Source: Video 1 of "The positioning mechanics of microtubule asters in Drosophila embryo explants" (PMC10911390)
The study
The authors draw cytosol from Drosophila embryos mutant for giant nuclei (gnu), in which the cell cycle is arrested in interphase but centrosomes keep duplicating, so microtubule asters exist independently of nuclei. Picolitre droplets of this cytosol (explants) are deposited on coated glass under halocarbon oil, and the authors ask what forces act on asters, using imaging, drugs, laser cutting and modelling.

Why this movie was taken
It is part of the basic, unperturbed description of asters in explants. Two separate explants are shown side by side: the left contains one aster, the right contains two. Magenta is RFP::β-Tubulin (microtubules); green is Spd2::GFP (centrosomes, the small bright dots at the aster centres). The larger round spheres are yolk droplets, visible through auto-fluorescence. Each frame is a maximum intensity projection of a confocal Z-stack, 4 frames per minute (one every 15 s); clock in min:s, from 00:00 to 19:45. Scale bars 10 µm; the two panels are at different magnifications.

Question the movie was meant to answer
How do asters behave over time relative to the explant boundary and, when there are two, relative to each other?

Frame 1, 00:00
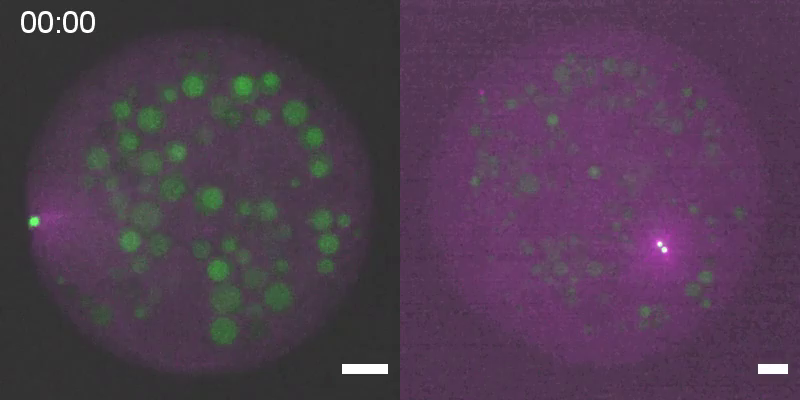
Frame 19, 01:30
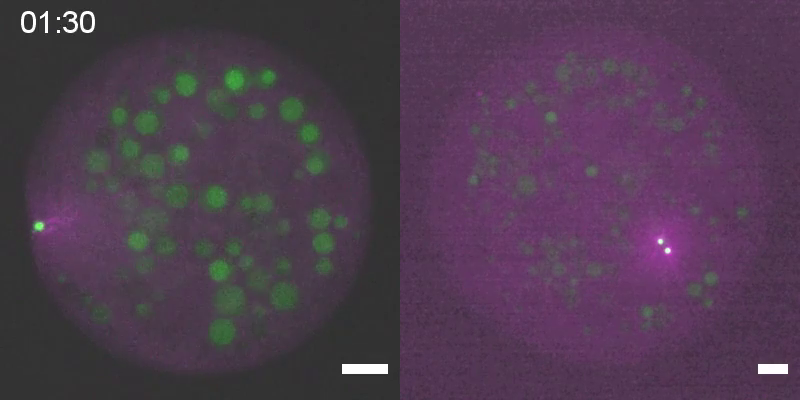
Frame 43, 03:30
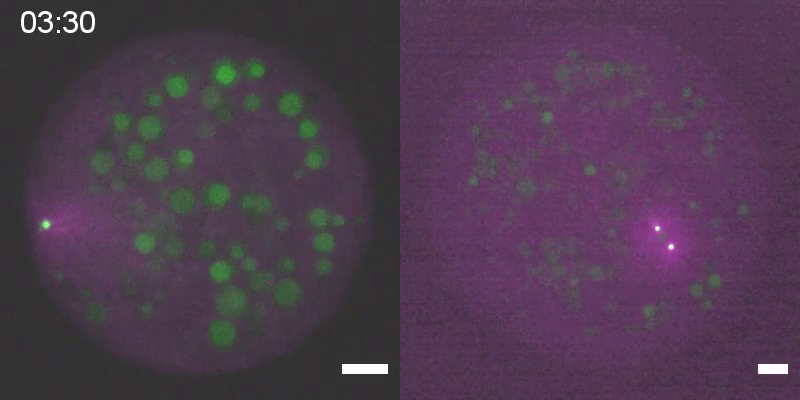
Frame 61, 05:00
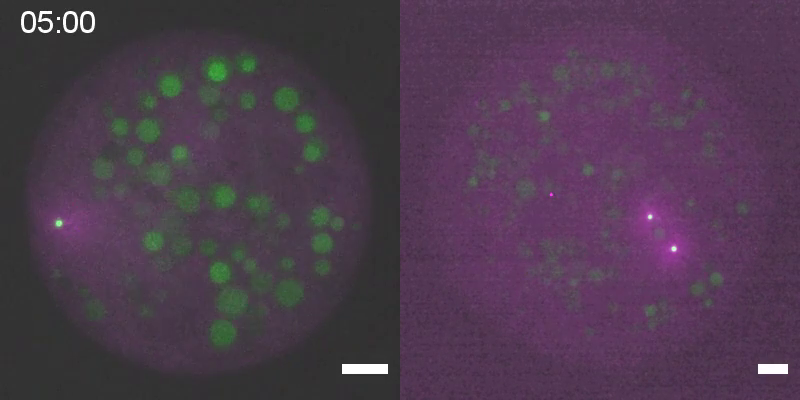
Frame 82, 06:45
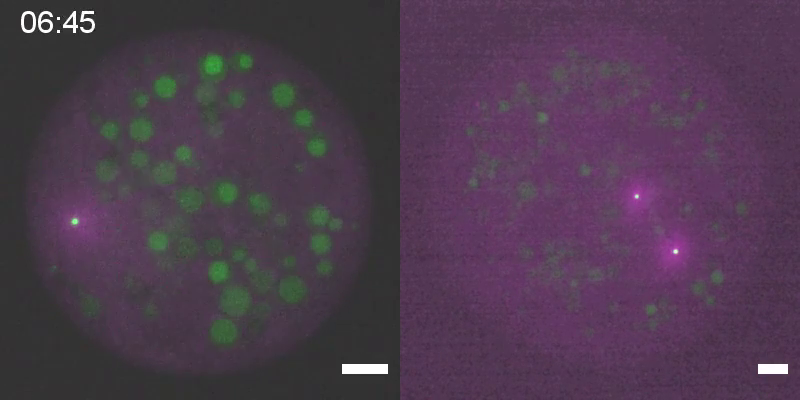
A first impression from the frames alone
Sister separation speed grows almost in proportion to spacing, then breaks off. Read from the contact sheets, the spacing is about 3 µm at 00:00, 4 at 01:30, 8 at 03:30, 12 at 04:30, 14 at 05:00, 17 at 05:30, 20 at 06:00 and 23 at 06:45, then stays at 26-28. From 01:30 to 06:00 this is close to exponential, at roughly 0.35 per minute, so speed rises with distance until about 20 µm and then collapses. Repulsion that only decays with distance would be fastest at the start. Inference: two radial asters may build antiparallel overlap as they part, so sliding or pushing force first rises and then drops when overlap runs out. Recruitment of motors or crosslinkers over time could give the same curve. One pair and eyeballed positions limit confidence.

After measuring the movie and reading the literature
Sister asters speed up, then stop, as published
In one explant, two newly split microtubule asters move apart slowly, speed up until about 16 µm apart and then slow to a stop; this is real, but the source paper already shows this explant, plots the same curve for nine explants and models it.

When a centrosome pair splits in a gnu explant, each daughter carries its own radial microtubule array and the two move apart. The first reader noticed that they start slowly, gain speed with distance and then stop, and suggested growing antiparallel overlap or a clock. No test of either cause is possible here: no motor or crosslinker is imaged, and there is only one untreated pair followed from the start.

Tracking confirms the rise and fall in that pair (1 of 1). The sisters are 2.4 µm apart at the start, 7.6 at 03:30, 19.2 at 06:00 and about 26-27 µm after 09:00. Speed climbs from about 1 µm/min to 5.75 µm/min at 16.3 µm, then declines smoothly to under 1 by 25.6 µm. The peak is at 16 µm, not 20, and the motion fades rather than breaks off. Speed is roughly 0.37 per minute times distance up to 16 µm, but a quadratic in time fits slightly better than an exponential, so strict proportionality is not established.

Projection is an unlikely cause: hiding a non-accelerating separation needs 8-11 µm of depth, in explants reported to be under 10 µm high.

Of four other pairs, one, treated with azide, shows both rise and fall. The buffer control only slows, the ablated pair rises late and unevenly, and the colchicine pair falls back together. Pairs at the same distance have different speeds, which speaks against distance as the only control, although treatments and explant size differ.

Midplane tubulin, on the axis and integrated across, fell throughout while speed rose. That gives no support to overlap mass building up, though tubulin is not overlap and bleaching was not corrected.

The finding is in the source paper. Fig 3A appears to be this explant. Fig 3B plots the same curve for nine explants and Fig 3E fits it. Supplement 1B fits distance with a tanh, whose foot is near-exponential. The text says that speed peaks near half final distance and that microtubule density alone fails, so short-range inhibition is added. The Discussion raises antiparallel sliding, crosslinks and friction. Fig 1G shows a similar slow start for single asters at the boundary.

The best explanation is the paper's: microtubule-dependent repulsion, weak at close range and fading as microtubules run out. Its drug and cutting experiments support repulsion, but the reason for close-range weakness is unknown. What is left as new is an approximate rate for one pair, of little interest.

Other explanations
(a) Antiparallel overlap builds up, then runs out (the reader's idea), as molecular cause within the repulsion: about 30%. For: right shape; the paper names sliding as a candidate. Against: tubulin signal at the midplane fell throughout, both on the axis (98 to 34 grey levels) and integrated across 20 µm of the midplane (1178 to 534), while speed rose to its peak; Fig 3D also falls, n=7. Limits: tubulin is not overlap, and bleaching and the projection were not corrected.
(b) A clock, with motors or crosslinkers recruited over time: about 15%. The paper says the peak is near half final distance whatever that distance is, which favours distance; within one pair time and distance cannot be separated. The buffer control is fastest when first seen, at 11.4 µm, which fits either.
(c) Early separation hidden along the optical axis: under 5%. A fixed tilt only rescales distance. Non-accelerating motion before 05:30 needs hidden depth of about 8 µm, growing then shrinking, or about 11 µm if it only shrinks. Explants are reported under 10 µm high, so depth alone makes the first case unlikely, not impossible; z-stacks were not available.
(d) Tracking or display artefact: under 2%; two trackers agree and repeated video frames were sampled once per time point.
(e) A yolk sphere wedging the pair apart: under 5%. A faint granule lies between them from about 03:30 (by eye), after separation had begun.

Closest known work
PMC10911390 (source, opened) is the nearest: apparently the same explant, the same rise and fall with n=9 and the same candidate mechanism. What is left as new is only an approximate early rate of 0.37 per min in one pair.
PMC10627822 (opened, passages only): sister centrosomes separate without a nucleus in enucleated C. elegans embryos; similar spacing question, but attributed to dynein-dependent pulling.
PMC9210305 (not opened, abstract only): centrosome separation kinetics in Drosophila syncytial embryos and centrocortin; nuclei present.
PMC8594625 (Deshpande et al., astral microtubule crosslinking in the Drosophila syncytium): tried, not available in the open collection, so the Feo/Klp3A link is untested here.

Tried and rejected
Hidden-z explanation: constant-speed and non-accelerating 3D fits need 8-11 µm hidden depth. Whole-movie tanh: rms 0.61 µm, tau 132 s. Speed laws: proportional to 16 µm rms 0.30; paper-type law rms 0.58; logistic rms 0.70 µm/min, the last two over the full range. Midplane tubulin as an overlap proxy: falls while speed rises; early signal between the sisters was similar to that at the same distance on their outer sides (98 against 104-110) and higher later (34 against 16-23 at 16 µm), roughly what adding two asters would give, so no clear midzone build-up was shown. Cross-pair speed at equal distance: confounded by drugs, ablation and explant size. A first peak search in Video 2 picked label text; seeds were then read from frames and checked by overlay. Smoothed speeds at track ends are edge-sensitive. Video 3 was not opened: single asters. Tests that could not be run: 3D tracking, more untreated pairs, motor or crosslinker imaging or depletion.

